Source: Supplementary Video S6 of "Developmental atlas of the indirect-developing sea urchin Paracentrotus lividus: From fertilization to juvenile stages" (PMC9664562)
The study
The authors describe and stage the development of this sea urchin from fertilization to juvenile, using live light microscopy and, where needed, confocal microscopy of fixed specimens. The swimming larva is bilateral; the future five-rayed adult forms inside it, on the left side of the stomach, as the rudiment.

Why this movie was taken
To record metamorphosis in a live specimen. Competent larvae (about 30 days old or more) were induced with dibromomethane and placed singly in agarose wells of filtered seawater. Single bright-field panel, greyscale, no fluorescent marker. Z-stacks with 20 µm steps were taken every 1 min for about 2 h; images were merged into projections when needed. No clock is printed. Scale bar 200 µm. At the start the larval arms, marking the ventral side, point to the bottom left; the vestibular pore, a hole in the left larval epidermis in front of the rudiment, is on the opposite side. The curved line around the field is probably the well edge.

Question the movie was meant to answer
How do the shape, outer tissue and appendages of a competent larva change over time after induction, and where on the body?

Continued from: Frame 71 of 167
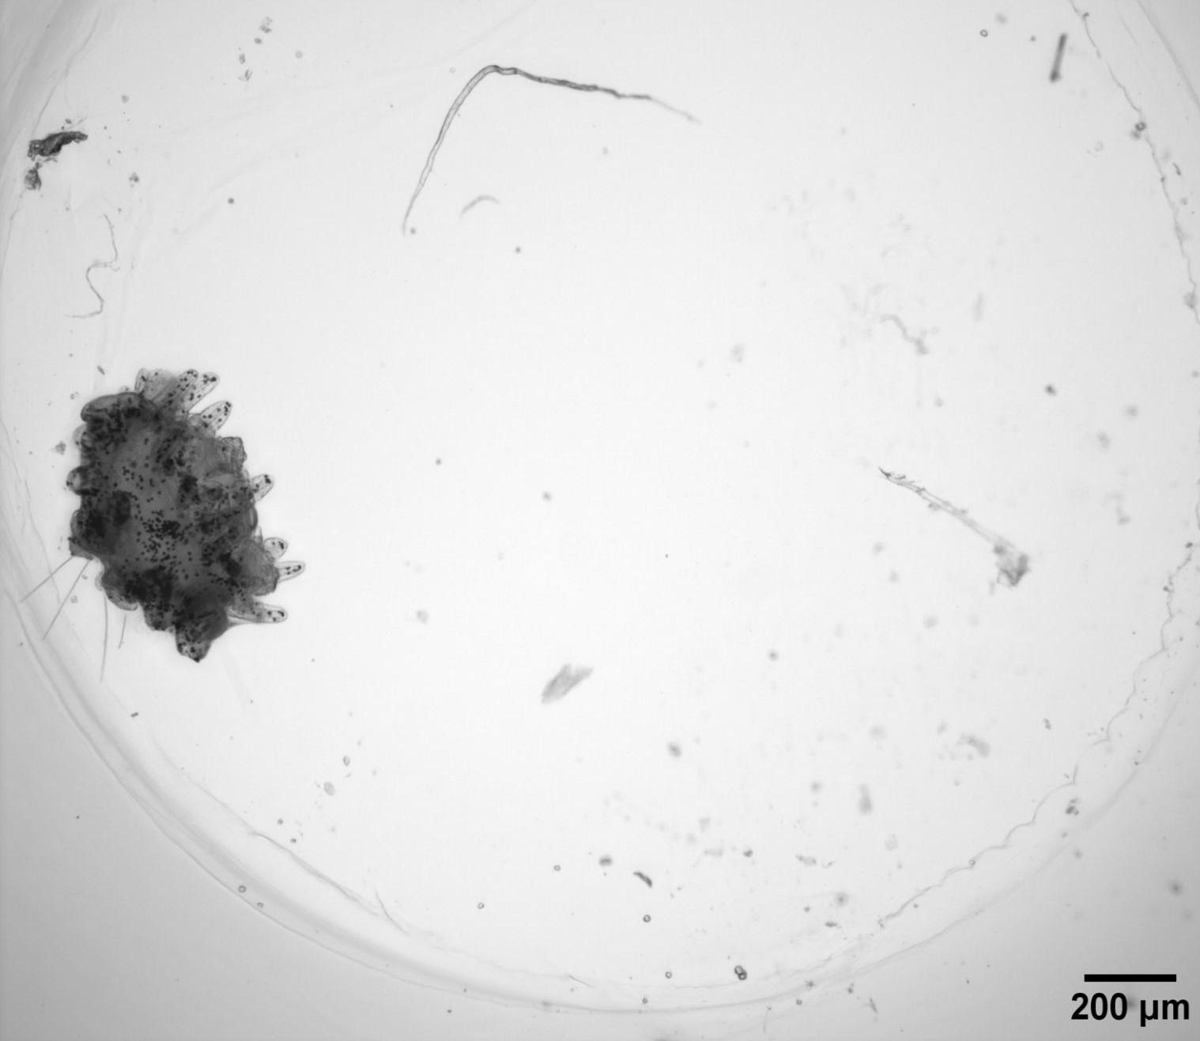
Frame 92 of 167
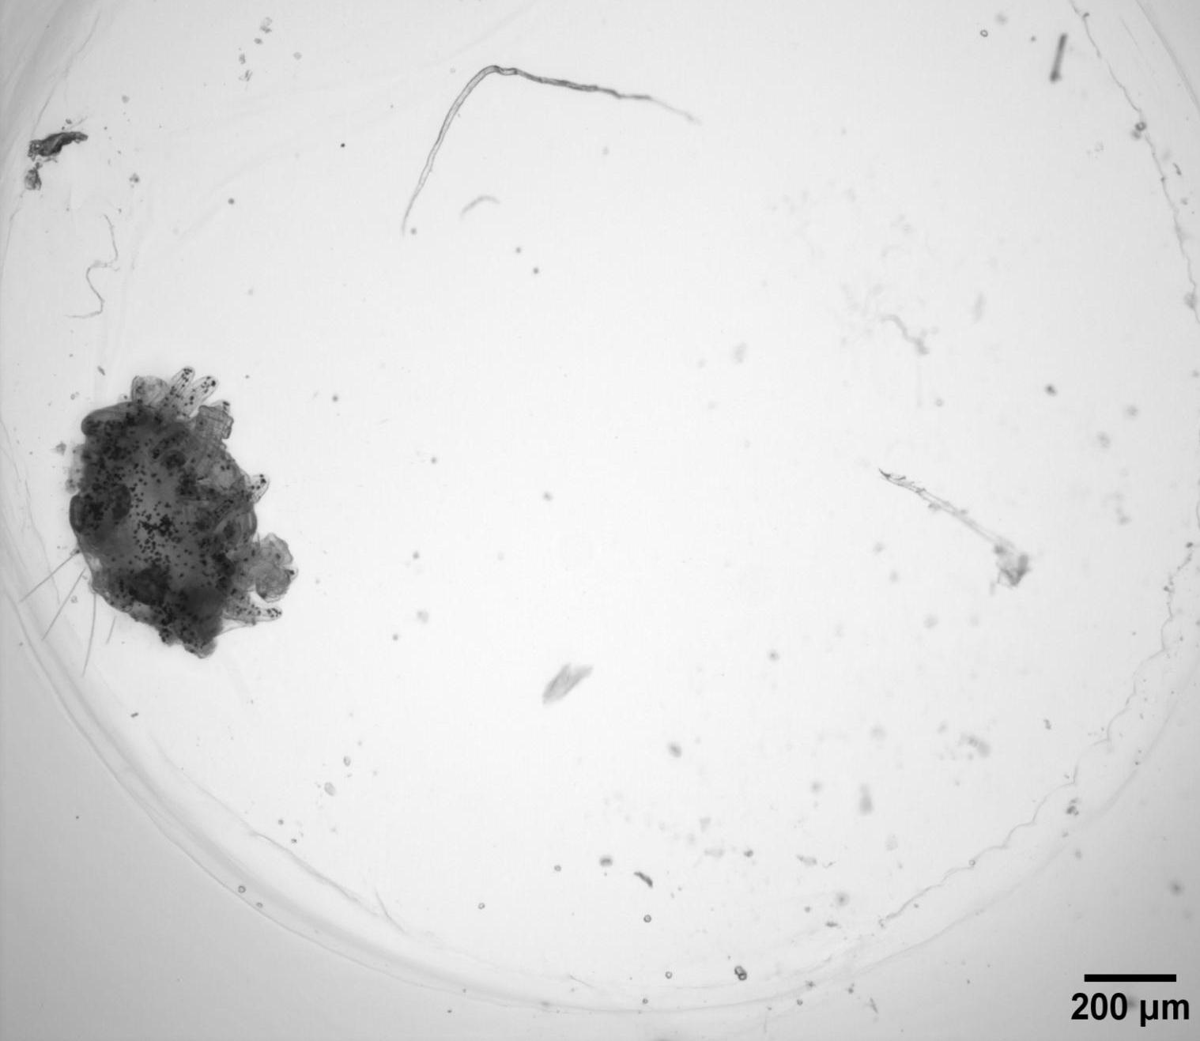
The juvenile is now mainly exercising its tube feet, while the remaining larval tissue slowly compacts around it. At the far shoulder a foot shoots out on a narrow stalk to about 160 µm at frame 83 and is back among the spines a minute later; it reaches out again, less far, at frames 87 and 91. The foot at the near-ventral shoulder folds back over the body, pushes out, partly withdraws by frame 89, then stands about 80 µm clear three minutes later, with its broad disc turned toward us. A third foot, between the shoulders, shifts across the body toward the far shoulder, its stalk cross-wrinkled as a shortened stalk would be. Such bending and turning is probably stalk muscle acting against fluid pressure. None visibly pulls or anchors the body, so this still looks like searching. The spines keep their length and change angle only slightly.

The larval side changes more gradually. The ventral, wall-side lobes flatten into a smoother margin, and the pointed ventral lobe becomes blunter, probably because contracted epidermis is drawn in, though slight turning contributes. On the wall-side flank, rounded lobes pale from about frame 76 and look loose and granular by frame 92, perhaps an early sign that some epidermis is coming apart. The bare rods remain attached, and overall body size barely changes.

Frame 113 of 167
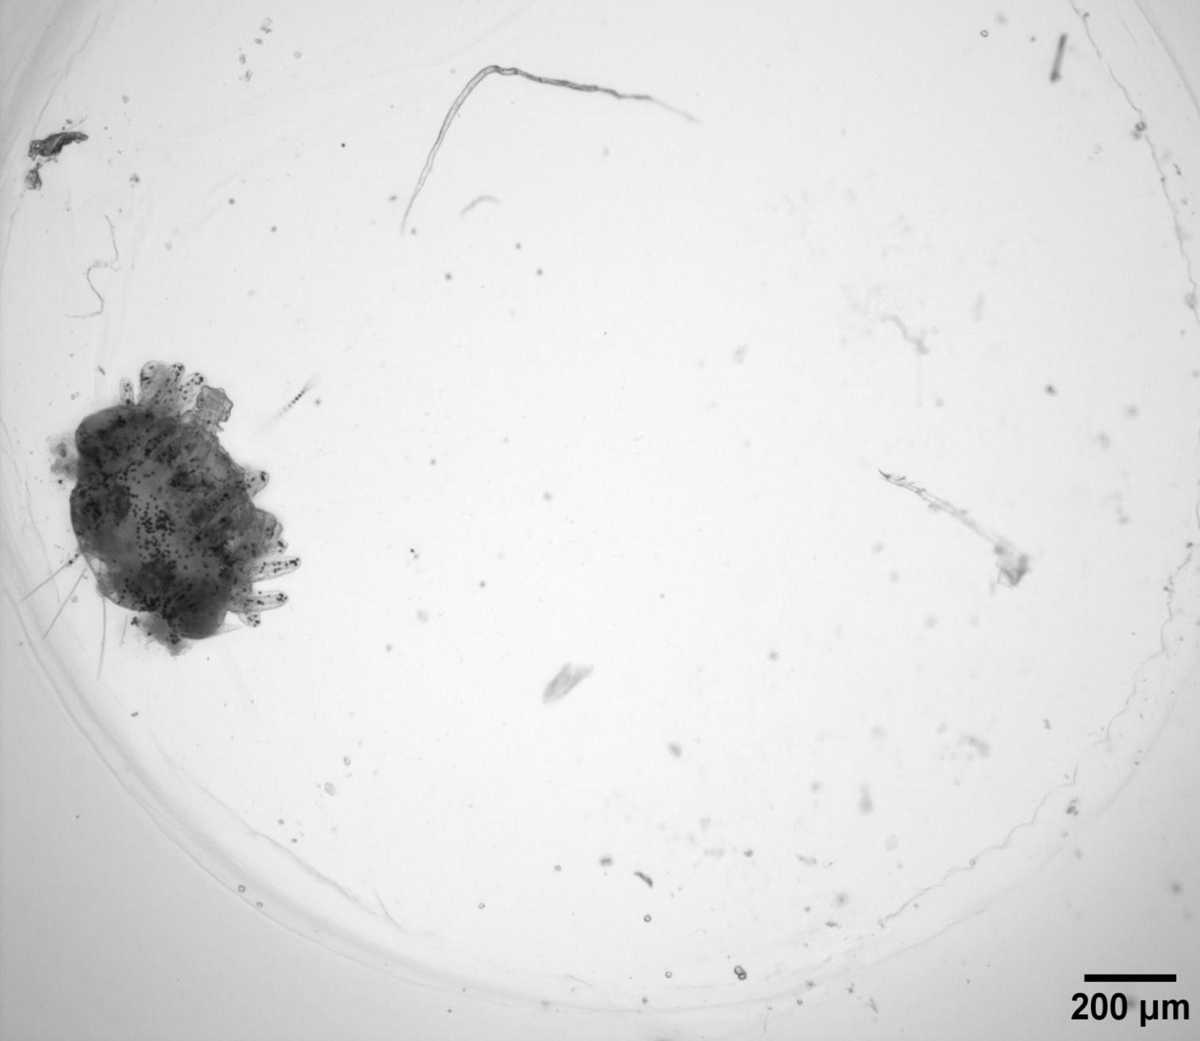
The juvenile's tube feet keep cycling, now with several feet reaching out at once, while the larval tissue around them rounds up and frays. At the far shoulder, one foot pushes out broadly by frame 95, shortens, reaches about 140 µm on a narrow stalk with a disc by frame 106, and is back among the spines one minute later. At frame 106 two feet at the near-ventral shoulder are also extended; one is gone by frame 107, while the other stays out a few minutes more and is largely withdrawn by frame 113, leaving parallel spines of unchanged length. Unlike the joint withdrawals seen earlier, these feet retreat at different times. Between the shoulders, a cross-wrinkled foot shortens and later protrudes again. No foot visibly anchors the body.

The larval margin becomes smoother, probably as contracted epidermis continues to be drawn in. The tip of the blunt ventral lobe pales and frays by about frame 98, and by frame 106 a pale, granular clump with loose pigment spots lies outside a smoother dark edge; the granular clump on the wall-side flank also enlarges. This may be larval epidermis loosening or breaking down; out-of-focus appendages could contribute, especially on the flank. The bare rods remain.

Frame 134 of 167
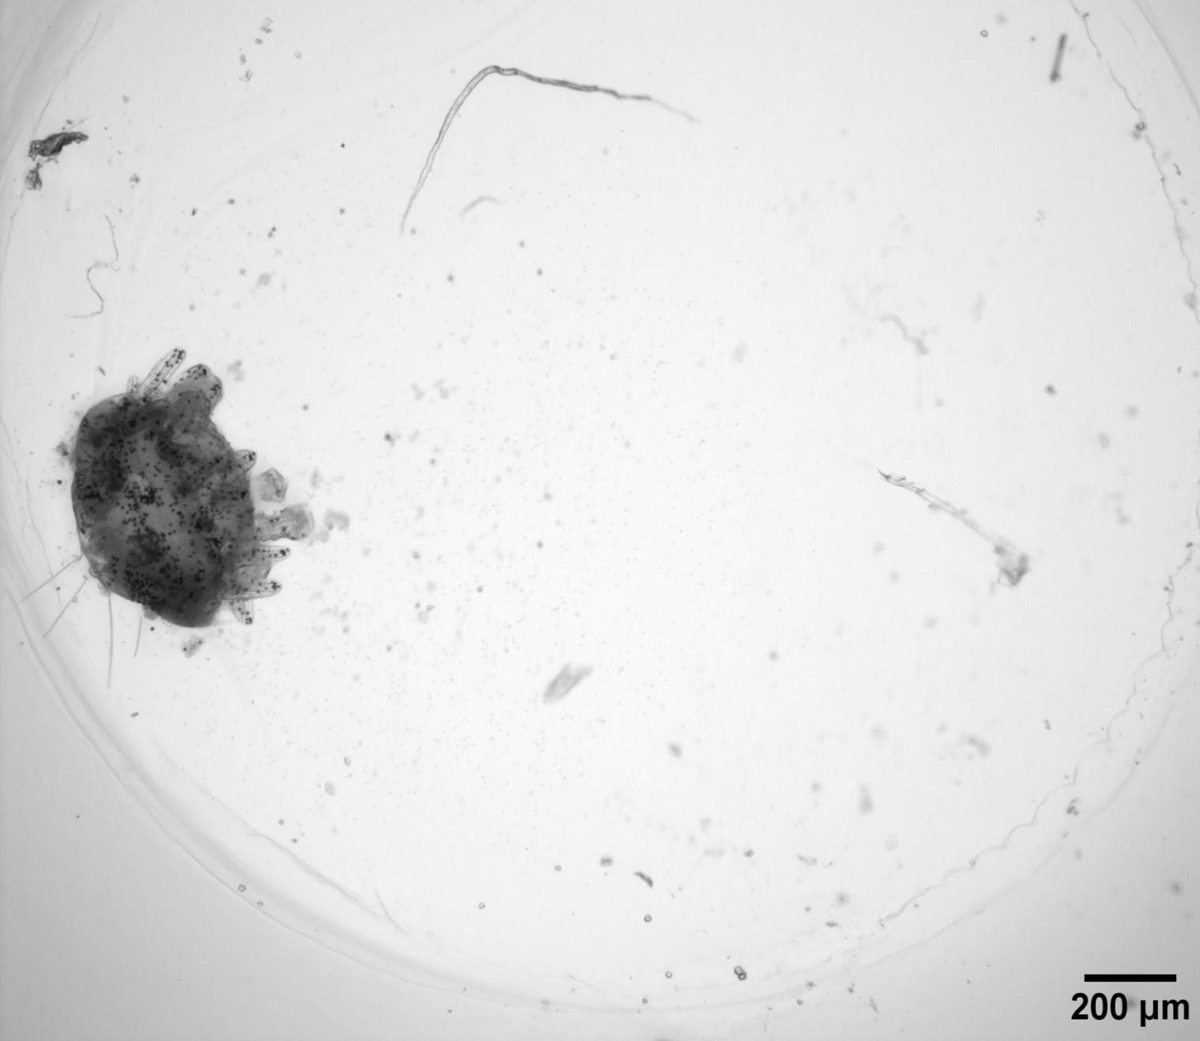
Larval tissue is now probably being shed as well as drawn in. The granular clump on the wall-side flank thins from about frame 120 and is nearly gone by frame 127. The ventral clump narrows to a point and leaves only a small separate scrap by frame 131. As both shrink, specks in the open water multiply roughly fivefold, mostly between frames 118 and 134, and larger flakes appear, many hundreds of micrometres from the body. The match in time makes epidermis breaking into cells and fragments the best explanation. However, the specks and flakes are seen on the juvenile's side, away from the shrinking clumps, so currents must have carried them there, or some came from tissue around the emerging juvenile; no fragment can be followed from its source. Loss of adhesion or cell death could drive it: dying cells are known in the larval arms of other sea urchins at metamorphosis (PMC3460732), but the movie cannot separate the two. Beneath, the margin is smoother and rounder, with the bare rods still attached.

The tube feet keep cycling. The near-ventral foot is out from frame 117, and by frame 134 a second disc stands clear beside it. The far-shoulder foot shortens by frame 131, then re-extends. Spines keep their length, and no foot visibly anchors the body.

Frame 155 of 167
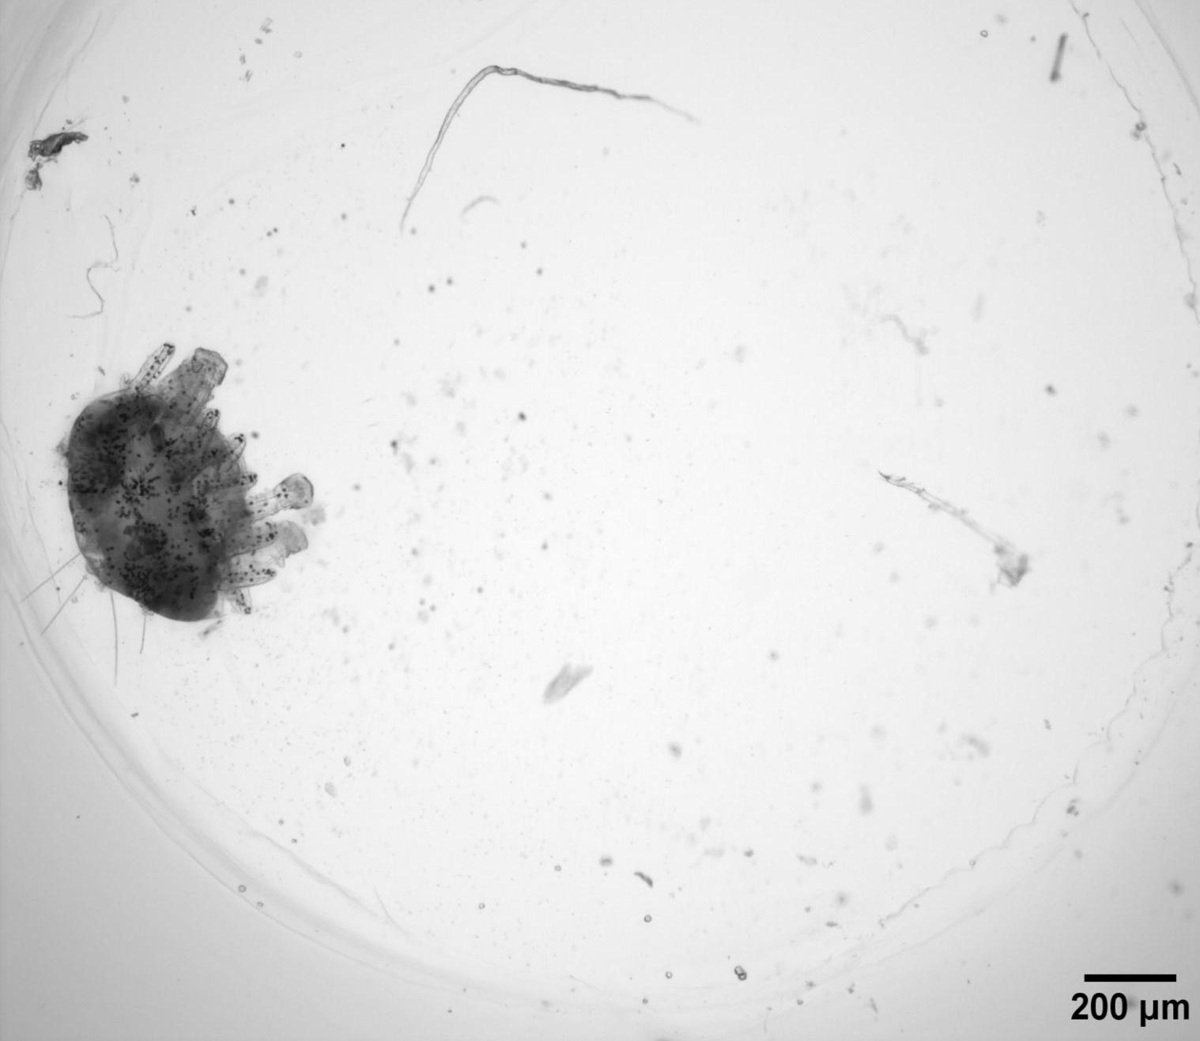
The juvenile's feet are still cycling, while the shedding of larval tissue has nearly stopped, so metamorphosis has passed from dismantling to the use of juvenile organs. At the far shoulder, one foot withdraws by frame 137, uncovering three spines, and a disc then appears nearly face-on. A foot extends again by frame 145, and after another withdrawal around frame 150 a broad, square-ended foot stands out about 100 µm. Near the ventral side, one to three discs stay extended throughout; at frame 153 one foot reaches about 200 µm on a thin stalk while another bends out of focus, and by frame 155 two feet have spread apart on distinct stalks. This asynchrony favours separate muscle control of each foot. The body shifts only slightly, so none visibly pulls or anchors it, perhaps because the feet face open water.

More spines show between the shoulders, probably because the feet moved aside and the body turned slightly, rather than through growth. The larval side is smooth and its size barely changes, with the bare rods still attached and no new large clump breaking away; the specks already in the water slowly thin out. The remaining larval tissue is therefore probably being compacted and remodelled internally, which this view cannot show.

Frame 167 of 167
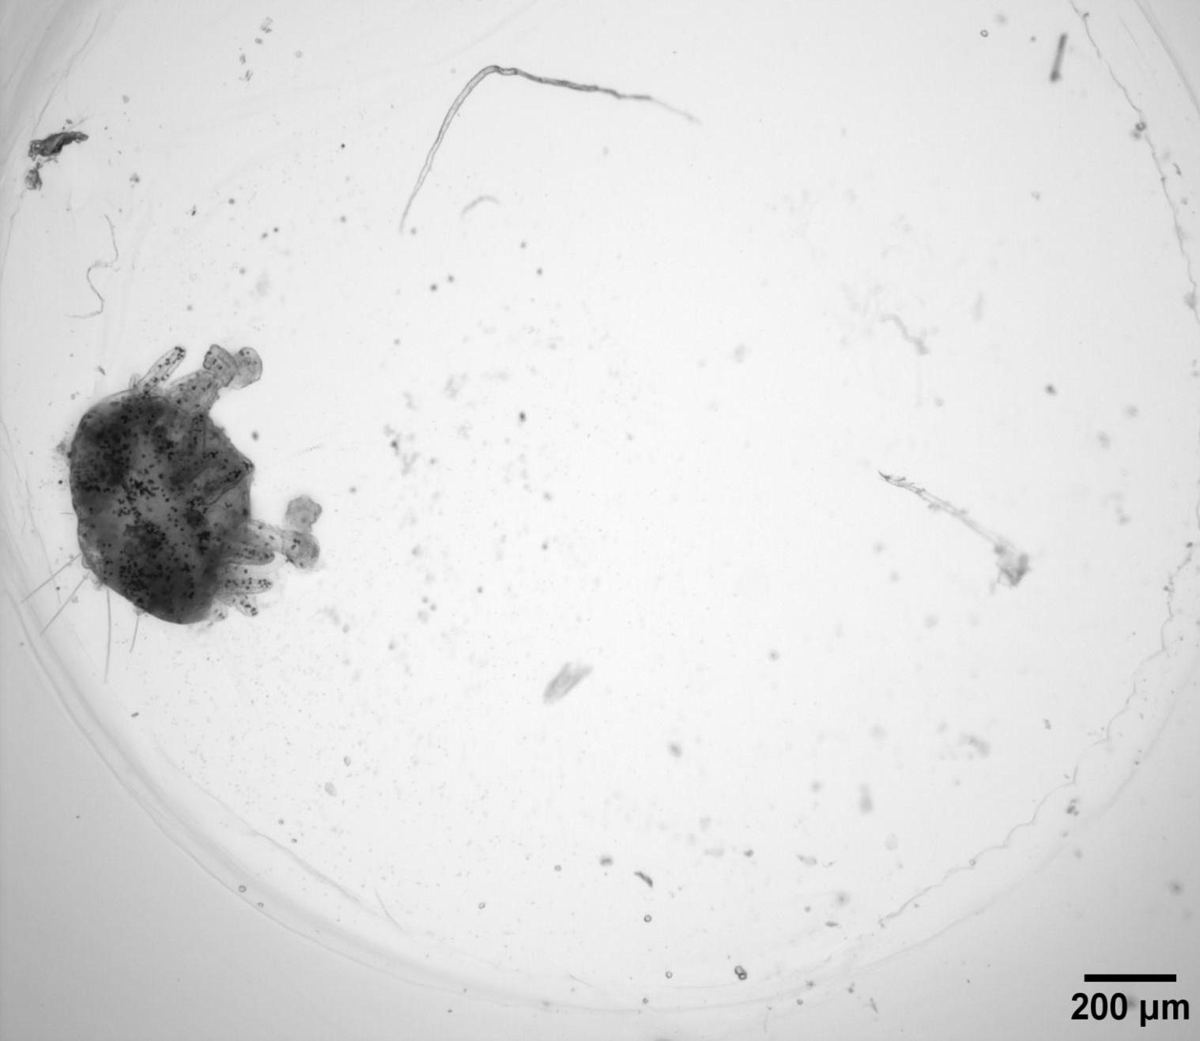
The juvenile ends the movie reaching with tube feet at both shoulders, still without visibly anchoring or pulling its body. At the far shoulder, the broad foot bends and shortens by frame 157. Two discs show at frame 159, one foot reaches out on a narrow stalk at 161, and two discs stand side by side at 167. The near-ventral pair converges, and one foot reaches well over 100 µm at 161 and shortens a little by 163. At frame 164 one foot there stretches to about 220 µm, among its longest reaches, with another disc clear and a third blurred beside it; it has pulled back a minute later, and two discs are out again by 167. This again fits stalk muscle working against hydraulic pressure in each foot.

Between the shoulders, spines that had projected now lie partly across the body, leaving a barer, angular margin. The rest of the body hardly shifts, so muscles at the spine bases may have tilted them, though slight tipping of the body remains possible.

The larval side barely changes, and the bare rods remain. External transformation is therefore well advanced but incomplete: in juveniles of this species, the jaw apparatus is still building its skeleton before the mouth opens (PMC7968366).

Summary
A competent sea urchin larva carries a prebuilt juvenile rudiment, so metamorphosis here is mostly unpacking the juvenile and dismantling the larva. Times assume one frame per minute; one frame (53/54) looks repeated and two (37/38) may be out of order, so they can be off by a minute or so. During roughly the first 20 min the ciliated larva swam, then pivoted against the well wall, while blunt projections, probably tube feet or spines, briefly protruded at the presumed vestibular pore (first at 6 min) and withdrew. From about 22–32 min the arm epidermis slid down its rods toward the body, leaving them bare. By 43 min the swimming bands had buckled, their ciliary fringe had thinned and stubs were reaching out; by 49 min the epidermis had opened and stalked tube feet were clear. Spines were exposed from about 50 min and kept their length, while tube feet extended to about 200 µm and shortened, probably by fluid pressure against stalk muscle. They mostly cycled separately, but twice (frames 52–53 and 61–62) all withdrew within the same minute. Contraction probably gathered most epidermis inward: the body outline without thin appendages shrank by nearly 30%, mostly in the first hour. Granular clumps appeared from about 90–105 min and broke up by about 130 min as specks filled the water. The juvenile ended at 166 min with feet extended, not visibly anchored, and rods still attached.

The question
The movie answers this clearly for external form, partly overall. The smooth larva (frame 8) became a lobed, compact body (frame 44), then a rounder, smaller one bearing juvenile appendages (frame 167); its projected area fell from about 0.24 to 0.17 mm², though early turning of the body contributes. On the ventral side, arm epidermis withdrew along its rods (frames 23–57). On the opposite, pore side, epidermis gapped and drew back (frames 45–50), exposing tube feet (clear from frame 47) and spines (clear at both shoulders by frame 51, more by 55). Remaining larval epidermis smoothed, with some probably shed from the ventral and wall-side flanks (fraying from frames 92–98, largely gone by 131). Early roll blurs some positions, and the view cannot show internal remodelling, attachment to a surface or the mechanism. Without an uninduced control, it cannot show that dibromomethane caused the changes.

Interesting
1. The rudiment seems to probe reversibly before commitment (frames 7–17), while most larval epidermis is intact. This could mean juvenile movement and larval collapse are separately controlled; another movie of the same paper shows tube feet already bending inside the closed vestibule. Moderate confidence, since rim folds could mimic early stubs. Test: image uninduced competent larvae, then block muscle or neural signalling.

2. Arm epidermis strips unevenly: one short arm is bared within about three minutes (frames 37–44), while the longest stays covered until about frame 57. Collapse may be triggered locally or depend on tension in each arm. The order is clear; its cause is a guess. Test: image actin, cut individual arms, locally inhibit contractility, and compare several larvae.

3. Some larval tissue is probably shed late, well after the appendages emerge (frames 98–134): clumps shrink as specks in the water multiply about fivefold. This suggests not all epidermis is internalised; cell death or lost adhesion could cause it. Fairly confident that material is released then, less so of its source, because the specks gather on the juvenile's side, away from the clumps. Test: label epidermis, stain for caspase activity and adhesion proteins, and examine the debris.

